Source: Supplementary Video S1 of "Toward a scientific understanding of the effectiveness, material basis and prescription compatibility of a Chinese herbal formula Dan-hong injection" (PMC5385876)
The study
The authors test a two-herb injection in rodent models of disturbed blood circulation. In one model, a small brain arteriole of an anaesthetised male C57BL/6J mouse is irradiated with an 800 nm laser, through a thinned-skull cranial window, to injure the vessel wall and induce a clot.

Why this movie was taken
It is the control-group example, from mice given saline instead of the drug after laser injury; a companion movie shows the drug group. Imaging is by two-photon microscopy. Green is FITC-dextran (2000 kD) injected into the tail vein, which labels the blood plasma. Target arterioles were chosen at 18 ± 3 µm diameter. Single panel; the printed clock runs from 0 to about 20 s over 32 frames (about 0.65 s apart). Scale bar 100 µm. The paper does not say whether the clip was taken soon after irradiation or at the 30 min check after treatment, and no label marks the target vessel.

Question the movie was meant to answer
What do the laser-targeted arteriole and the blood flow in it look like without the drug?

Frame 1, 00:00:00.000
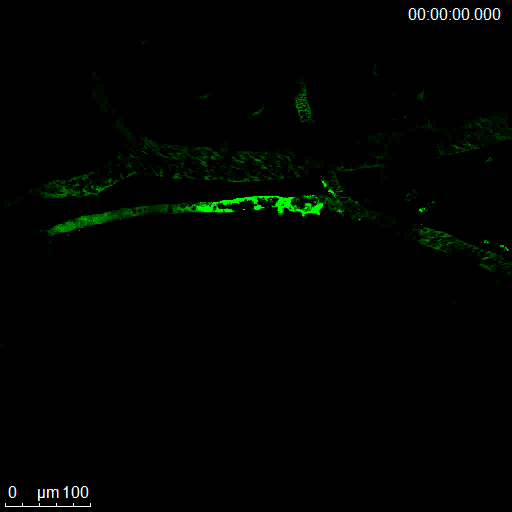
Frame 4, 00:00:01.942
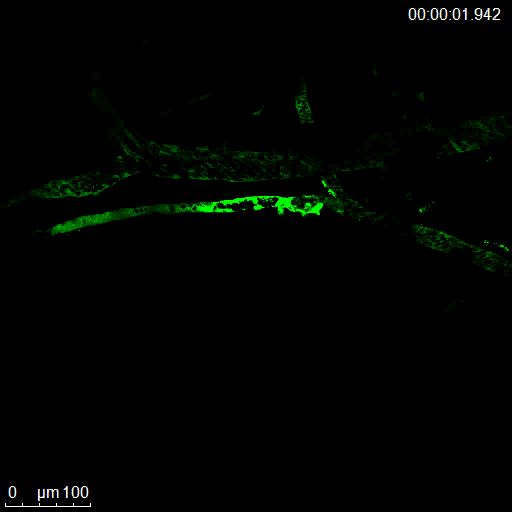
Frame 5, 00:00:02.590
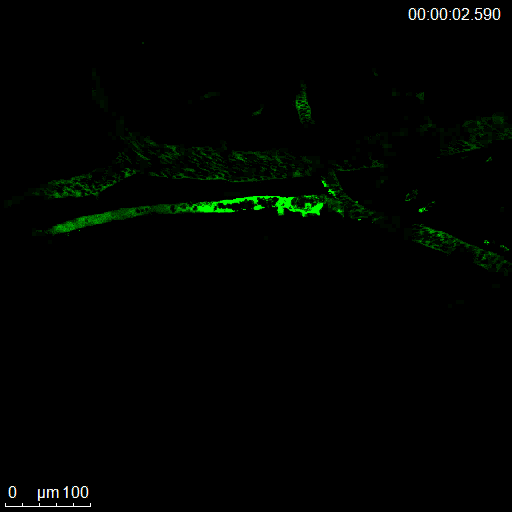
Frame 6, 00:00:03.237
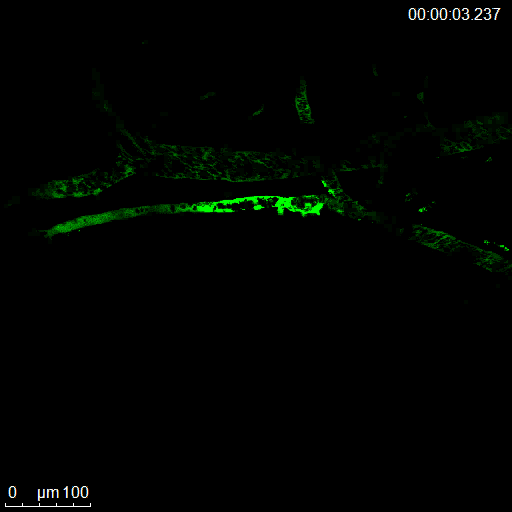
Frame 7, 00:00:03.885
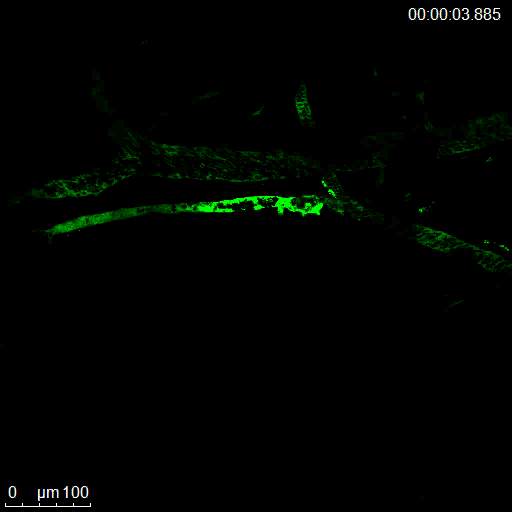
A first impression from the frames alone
Trapped cells keep creeping toward a fixed plug, and most of the slowing occurs in the last short stretch before it. In the frames, single cell shadows advance over the clip by about 21 µm (midway), 17 µm (inner) and 8 µm (dextran-rich edge), while the clumps stay put. The midway and inner cells lie roughly 40 µm apart and differ little in travel. The inner and edge cells start only roughly 15-20 µm apart and differ by about 9 µm. In a straight tube of constant width, this means fluid volume is lost mainly just before the plug, unless the edge cell is slowed by wall contact or packing. A local sink such as an unseen side branch, leaky injured wall or porous plug margin is therefore more likely than uniform seepage. A vessel counted as occluded would then still have a measurable residual trickle, which could serve as a more sensitive drug readout than open versus closed. The sink is inference.

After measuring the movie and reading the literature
Trapped blood cells creep toward a fixed clot
In one mouse brain arteriole blocked by a laser-made clot, 9 of 12 tracked shadows beside the clot still creep toward it at roughly 0.1 to 1.4 micrometres per second and slow down in the last 50 micrometres or so, but the movie cannot show where the fluid goes.

First, what cannot be decided: this is one vessel in one 20 s clip in a single optical plane. No depth stack, small tracer or labelled red cells exist, so the fate of the fluid is untested. S2 has no blocked column and cannot serve as a repeat.

The supplement names the lower vessel as the blocked control vessel, 30 minutes after injury, and says its flow "stagnated". It is not fully still. Of 12 shadow tracks in the column beside the plug, 9 move toward it, at 0.07-1.4 µm/s; of 22 tracks in the plug, none does. Landmarks shift by at most 0.26 px. The creep is real.

The spatial claim is partly right. Speed is about 0.95 µm/s at 60-56 µm from the plug and 0.2-0.4 at 40-20 µm, then falls to 0.1 or less within 16 µm. Much of the slowing therefore does fall in a short stretch, about 52-36 µm out. The two key cells, however, start 28 µm apart, not 15-20. The shape is undecided. On seven tracks a line, a ramp and a step have nearly the same misfit; on nine the step has the lower misfit than the line, yet it predicts left-out tracks slightly worse. In simulation a step at 40 µm comes somewhat closer than a linear fall, and neither fits well. I withdraw an earlier statement that the line fits far better.

Reading this fall as fluid loss needs cell speed to represent local flow. That fails in places. Inside 32 µm the upper lane is immobile while the lower lane moves at up to 0.47 µm/s. Late in the clip the cell 23 µm away outruns the one at 37 µm, and of three cells timed in thirds only one slows as it approaches. Flow also changes during the clip. Against my lane reading, the lower lane alone slows from about 0.95 to 0.4 µm/s between 60 and 40 µm, so lanes do not explain everything, and a local sink stays possible at about 20%. Distributed loss, gravity settling and, less likely, vessel widening (not seen in plane) are also open to some degree.

The nearest paper opened, PMC9198651, reports lasting slow flow after laser thrombosis in mouse arterioles, but the passages read give no creep near the plug. Clot permeability and residual flow are known. What is new is small: one arteriole described as stagnant still creeps, at least about 500 times slower than the reported control mean. The cause and any use as a drug readout are untested.

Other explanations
1. Local sink before the plug (first reader).
For: a fall from about 0.95 to 0.4 µm/s at 52-36 µm, also in the lower lane; a simulated step at 40 µm fits somewhat better than a linear fall. It lies close to the outer part of the dextran-rich margin (130-180 grey-level edges mostly 25-39 µm). 
Against: lanes and timing confound it; downstream E outruns D; 2 of 3 timed tracks speed up; the step predicts left-out tracks worst of the compared non-constant fits; no branch or leak seen. About 20%.

2. Distributed loss, or plasma slipping past cells into a porous plug.
For: a line does as well as a step on 7 tracks. 
Against: measured speeds at 40-32 µm lie well below the linear simulation (0.21-0.37 against 0.50-0.65); non-monotonic beyond 95 µm. About 25%; 1 and 2 overlap with the best explanation.

3. Passive widening of a sealed segment. Needs about +1 µm of width (own estimate); width mostly changes 0 to -0.7 µm, one position -1.4. In-plane only. About 5%.

4. Cells settling or rolling under gravity in still plasma.
For: about 1 µm/s is expected for a red cell (own estimate). 
Against: should not depend on distance to the plug; cells stay in focus. Vessel tilt unknown. About 10%.

5. Drift or display artefact. Excluded by landmarks and 0 of 22 plug tracks moving. Under 2%.

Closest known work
- Nearest: PMC9198651, passages read. Mouse cortical arterioles, laser thrombosis under two-photon, line-scan velocity. Same: lasting reduced flow with a stable luminal clot. Differs: 30-50 µm vessels; no creep or profile toward the plug in the passages read.
- PMC3788741, passages read: simulated flow at a non-occluding thrombus, with stagnation zones upstream and downstream. Differs: flowing vessel.
- PMC3681659, passages read: permeability and advection in fibrin networks, citing transport within platelet thrombi. Differs: no cell creep in a blocked vessel.
- PMC8795216, passages read: residual flow beyond occlusions in stroke from clot permeability and collaterals. Differs: large human arteries, CT.
- PMC12125035, abstract only: clot perviousness as a predictor, so residual flow as a readout is not a new idea.
What is left as new: a measured micrometre-per-second creep in one arteriole described as stagnant. Absence is judged from 9 searches only.

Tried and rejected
- My earlier claim that a line fits far better than a step: withdrawn. It rested on a small-sample penalty; raw misfits are nearly equal or favour the step.
- First automatic tracker: jumped between neighbouring shadows for B, D, F2 and one clump; replaced by peak linking.
- Dextran piling up by filtration: fronts moved in opposite directions at different thresholds and lanes. Dropped.
- Vessel widening: not seen.
- Windowed velocity at 66-78 µm: pulled to zero by fixed features in the lower lane while the upper lane gives 0.8-1.2 µm/s; not used for shape.
- S2: no blocked column. The correlation measure works in S1 (0.83 near the plug, -0.03 in the vein).
- A check crop missed the vessel.

